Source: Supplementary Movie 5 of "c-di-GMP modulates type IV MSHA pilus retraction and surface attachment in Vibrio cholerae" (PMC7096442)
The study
The authors label the type IV MSHA pilus of the bacterium Vibrio cholerae, film it on living cells, and test how the pilus, its motor ATPases and the signalling molecule c-di-GMP act in attachment to surfaces.

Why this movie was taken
It is part of the first direct look at labelled pili on live cells. The strain is most likely O1 El Tor A1552 with mshA T70C (a cysteine in the major pilin MshA that binds a maleimide dye); the genotype is not stated for this movie. Cells were stained with Alexa Fluor 488 or 594 maleimide (which one is not stated), washed, and placed on an agarose pad. Green is labelled MshA, shown in a green colour map after digital filtering, gamma correction and intensity normalisation, so brightness is not quantitative; grey is the bright-field image of the cell. Single panel, one frame every 6 s for 6 min, played at 5 frames per second. No scale bar or clock is visible in the supplied frames.

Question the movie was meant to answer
Does the labelled pilus signal on the cell change in length, number, shape or position over time, and if so how?

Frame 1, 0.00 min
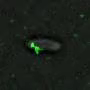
This single curved-rod Vibrio cholerae cell carries MSHA pili, type IV filaments built from thousands of copies of the pilin MshA. From other work, unassembled MshA waits in the inner membrane; the extension ATPase MshE, which binds c-di-GMP (PMC5013675), drives its addition at the filament base, and the retraction ATPase PilT drives its return to the membrane. Unlike the rapidly cycling competence pili of this species, MSHA pili tend to be kept extended and to retract on a stimulus, while PilT also helps start their assembly (PMC9815625). The dye binds the cysteine of MshA. It crosses the outer membrane and labels pilin waiting in the inner membrane as well as pilin in filaments (PMC9815625), so a pilus assembled after the wash can still be seen. The movie asks whether these filaments are static or dynamic.

At the start, the cell already displays assembled pilus material, all toward one pole: a compact patch lies near that pole, and a branched patch on the adjoining flank sends one short arm outward and a fainter one along the cell side. The arms are probably separate pili, or bent or bundled ones, since type IV pili do not branch. The other half of the cell shows no clear signal, although filtering and intensity scaling could hide the labelled membrane pool. One frame cannot tell whether any filament is extending, retracting or stuck to the agarose.

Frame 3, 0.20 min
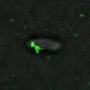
The cell holds its MSHA pili steady over these 12 s, with no convincing extension or retraction. The patch near the pole, the outward arm on the flank and the fainter arm along the cell side keep their arrangement and roughly their length. The small shift of the cell is shared by the specks around it, so it is stage drift rather than pulling by a pilus.

This pause is informative because other type IV pili commonly move at tenths of a micrometre per second, fast enough for an arm this short to be drawn in within such an interval. Holding still is the expected resting state of MSHA pili, which in other work are kept extended until something triggers retraction (PMC9815625). Probably PilT is not actively disassembling these filaments now, or their tips are held by the agarose and resist it. A cycle completed between frames 6 s apart could be missed, and a pause this short does not show that the pili are permanently static.

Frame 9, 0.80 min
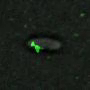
The cell keeps its pilus cluster in place, and only the faint arm along its side changes: it loses MshA signal gradually over these 36 s, while the flank patch becomes rounder and fuller where that arm joins it. The outward arm and the patch near the pole persist with little change.

Slow retraction of the side pilus, with PilT returning labelled pilin to the membrane at its base, could explain this. However, a weak spot remains about where the arm ended, whereas a retracting filament should draw its tip inward. Bleaching, tilting out of focus or intensity scaling of an already dim filament therefore remain plausible. If it is retraction, it is far slower than usual for type IV pili, probably because the filament is held or its motor engages only intermittently. The outward arm's steadiness fits the idea that the arms are separate pili, each behaving independently.

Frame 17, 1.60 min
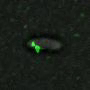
The cell keeps its outward MSHA pilus essentially idle for these 48 s. The outward arm holds its length and angle, the flank patch stays compact, and the patch near the pole remains, slightly slimmer and with a dimmer link to its neighbour. The only continuing change is at the side arm, whose weak end dims further without clearly moving toward the flank; a trace of it is still visible at 1.60 min.

Fading in place is not what PilT-driven retraction should produce, because disassembly at the base would draw the tip inward. General bleaching does not explain it well either: of the specks away from the cell one dims but others do not, and the pilus patches keep their signal, although rescaling of the display could mask a uniform loss. The loss is therefore specific to this thin arm. It may be tilting out of the focal plane, a faint filament dropping below the display filter's cut-off, or retraction of a few subunits at a time; the fuller flank patch leaves retraction possible. The outward arm has now stayed steady for over a minute and a half, so its motor is probably disengaged or its filament held by agarose or neighbouring pili; the images cannot separate these.

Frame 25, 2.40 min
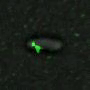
The cell still neither extends nor draws in a labelled MSHA pilus: the outward arm reaches the same distance from the flank at the same angle, and the side arm does not return. The flank patch changes gradually from a rounded body with a distinct arm to a wedge tapering into that arm, while the patch near the pole becomes more compact and again lies closely against it.

These changes are near the resolution limit. They probably reflect slight bending or repacking of neighbouring pili, or intensity scaling, rather than PilT-driven disassembly, which should have shortened the arm. The flank patch can change shape without any change in arm length, so its earlier fullness is weaker evidence for retraction of the side pilus than I suggested. Almost two and a half minutes of stability is long compared with the seconds over which other type IV pili often retract, and favours a held filament or an inactive motor.

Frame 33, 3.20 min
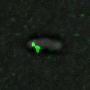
The cell still holds its MSHA pili without measurable extension or retraction. The outward arm reaches the same distance from the flank at the same angle, no labelled filament appears elsewhere on the cell, and of the side arm at most a short, faint stub is left against the flank patch. The flank patch looks rounder again with a narrower, more distinct arm, while the patch near the pole becomes slightly longer and slimmer.

Because the flank patch has largely reversed its earlier wedge shape, that wedge is better read as a small fluctuation in pilus packing, or in signal scaling, than as progressive change. Net loss of pilin through PilT should shorten the arm, which it has not done. The cell body also stays put and shows no sign of being pulled. After more than three minutes, the arm is probably a stalled or held filament, but immobility alone cannot distinguish an idle motor from one working against a fixed filament.

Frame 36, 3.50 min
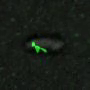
The cell now shows a second clear MSHA pilus, its first abrupt event: after little change through 3.40 min, a straight filament about a fifth of the cell's length appears within one 6 s step. It leaves the flank patch where the stub of the faint side arm was and runs beside the cell toward the other half, angled slightly away from the body. The outward arm keeps its reach while the flank patch again looks like a wedge.

MshE probably drove rapid extension. For a cell 2 to 3 micrometres long (an assumed size, since there is no scale bar) that means roughly 0.06 to 0.1 micrometre per second, or more if growth took less than the full step. The brightness of the new filament is no obstacle, because the dye also labels MshA waiting in the inner membrane (PMC9815625), which is the pool MshE draws on. An existing pilus could instead have swung out of the patch or into focus. Neither is favoured: the two patches lose almost no signal as the filament appears, although clipping of bright areas could hide a small loss, and the surroundings show no unusual change, as a focus shift would bring. Emergence from the old stub suggests that the same pilus machine, or a close neighbour, is active; my idle-motor reading applies at most to the outward arm.

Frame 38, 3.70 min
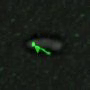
The cell extends its side pilus further, in a step rather than steadily: the filament holds its length for 6 s, then by 3.70 min is about half as long again, its tip moving toward the other half of the cell. In a cell 2 to 3 micrometres long that is probably about 0.05 micrometre per second, of the same order as its first appearance, so MshE seems to work in bursts, though frames 6 s apart cannot give the speed within each burst.

MshA signal is nearly even along the filament, with a slightly broader end. That fits a filament built from one uniformly labelled membrane pool, and gives no sign of a well-labelled old segment pushed out by unlabelled new pilin. The broad end is probably a small curl or a second filament lying there, and near the resolution limit it could be neither.

The patches again keep their signal while the filament gains, which makes sliding or unfolding of an existing pilus from the patch less likely, though not impossible. The steady outward arm suggests each pilus machine is controlled separately, or that the arm is simply held.

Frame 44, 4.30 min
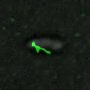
The cell stops extending its side pilus and holds it for these 36 s: the tip stays at nearly the same distance from the flank patch, with no further growth and no retraction. MshE has probably paused, and PilT has not engaged or cannot pull the filament in. This fits extension in short bursts followed by a hold, and agrees with other work in which MSHA pili are kept extended until a stimulus triggers retraction (PMC9815625); a pilus held out this way has time to meet a surface. Friction with the agarose could produce the same hold.

The filament bows very slightly near its base, where MshA signal fills in next to the flank patch. A fixed-length filament should not gain label, so bundling with a neighbouring pilus, refocusing or intensity scaling is the likeliest cause. The link between the flank patch and the patch near the pole also thickens, perhaps because neighbouring pili lie closer together. The outward arm stays nearly unchanged.

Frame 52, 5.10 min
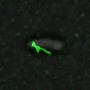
The cell keeps its side MSHA pilus extended for another 48 s, so the hold since 3.70 min now lasts about 84 s. The tip stays at almost the same distance from the flank patch, showing neither a new burst of extension nor the start of retraction. The outward arm and both patches are also essentially unchanged.

The filament looks a little straighter from about 4.70 min, but the change is smaller than the images can resolve, so it gives no evidence of PilT taking up slack; the cell body is not drawn toward the tip either. The steadiness itself says more. A free, thin filament should swing between frames, as a filament at a cell pole does in another movie of this study, so the surface or neighbouring pili probably restrain this one.

MshA signal stays even along the shaft. With length and signal both holding, this stretch shows no net addition or removal of labelled pilin.

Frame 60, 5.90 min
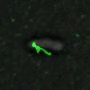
The cell keeps its side MSHA pilus extended to 5.90 min, now about 132 s since 3.70 min, with no clear change in reach. The tip ends a few percent of the filament's length farther out than at 5.10 min, close to what the images can resolve, so a small further extension is possible but not established; retraction is not seen. The outward arm and both patches also persist. After its rapid appearance and one further lengthening, this pilus has spent most of its visible life out, which would favour lasting surface contact over quick retrieval.

The filament takes on a faint S from about 5.40 min, again near the resolution limit, and from about 5.50 min a brighter knob forms at its end and stays. MshA subunits join at the base, so the knob cannot be growth at the tip. It is probably a curled or refocused end, and a gain in brightness this late argues against strong bleaching of the filament. The outward arm never visibly changed reach, so the clear dynamics appear only on the cell's side.

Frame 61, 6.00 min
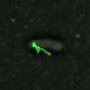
The cell keeps its MSHA pili unchanged in reach over this last 6 s: the side pilus still ends in its knob at almost the same distance from the flank patch, and the outward arm and both patches persist. The shaft looks slightly straighter, but this is no larger than its earlier flicker, so it gives no sign of PilT pulling. The hold since 3.70 min is now about 138 s.

Over six minutes, this cell therefore shows a faint arm that dimmed down to a stub, one abrupt appearance of a side pilus from the same place with a further lengthening, and then a long hold. Burst-like extension by MshE is the likeliest reading of the lengthening, since the patches lost almost no signal as the filament gained it, though unfolding from the patch is not fully excluded. Whether the hold reflects a paused motor or a filament restrained by agarose stays open. Simply deleting a motor would not settle it: cells lacking MshE make no MSHA pili, and most cells lacking PilT make none either, because PilT also helps start assembly (PMC9815625). Removing PilT or MshE after the pili are out would be a cleaner test.

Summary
This Vibrio cholerae cell carries MSHA pili, filaments of MshA pilin. From other work, MshE extends them, PilT retracts them and also helps start their assembly, and the pili are normally kept extended until a stimulus makes them retract (PMC9815625). The dye labels MshA waiting in the inner membrane as well as assembled filaments (PMC9815625), so newly built pili can be seen.

Labelled pili stayed clustered in one half of the cell: a patch near the pole and a flank patch with a steady outward arm. A faint side arm dimmed gradually from about 0.5 to 2 min, leaving at most a short stub. Its end did not clearly move inward and the rest of the cluster kept its signal, so neither retraction nor general bleaching is established. Until 3.40 min the cell otherwise showed only small shape fluctuations.

At 3.50 min a new filament about a fifth of the cell's length appeared from the stub's position within one 6 s step, and by 3.70 min it was about half as long again. This was probably MshE-driven extension: the patches lost almost no signal as the filament gained it, although unfolding from the patch is not fully excluded. The filament then held its reach to within several percent for about 138 s, to 6.00 min. The cell body was not visibly pulled.

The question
Yes, the labelled signal changes, mostly in discrete episodes rather than continuously. Number and length change most clearly: the side filament is absent at 3.40 min, present at 3.50 min and longer at 3.70 min, then keeps its reach to 6.00 min. Shape changes after that are near the resolution limit, apart from a brighter knob that forms at the filament's end from about 5.50 min. The cluster's position and the outward arm's reach stay nearly constant throughout.

The movie answers clearly that the pilus display is dynamic, but only partly how. Extension is likely and clear retraction is not seen; one cell with 6 s frames and non-quantitative brightness cannot identify the motors.

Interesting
First, one pilus appears while its neighbour, the outward arm, never clearly changes reach. Each pilus machine may be controlled separately; moderately sure, since agarose could simply trap the arm. Faster imaging of many cells in liquid, alongside labelled MshE and PilT, could test this.

Second, the new filament emerges where the faint side arm had dwindled to a stub. The same pilus machine may have been used again, or a short pilus left in place may have resumed growth. I am unsure, because neighbouring machines cannot be resolved here. Marking the assembly machinery together with the pilus would show whether one site extends repeatedly. Deleting PilT would not be a clean control, as it removes most MSHA pili; depleting it after assembly would be better.

Third, all clear MSHA signal stays in one half of the cell for six minutes, whereas other work finds MSHA pili spread evenly along cells, most often four each (PMC8282333). With so few pili, chance could cluster them on one cell, or filtering could hide weak pili elsewhere, so I doubt a fixed polarity. Mapping pili against labelled assembly proteins and a marker of the flagellar pole across many cells would test it.

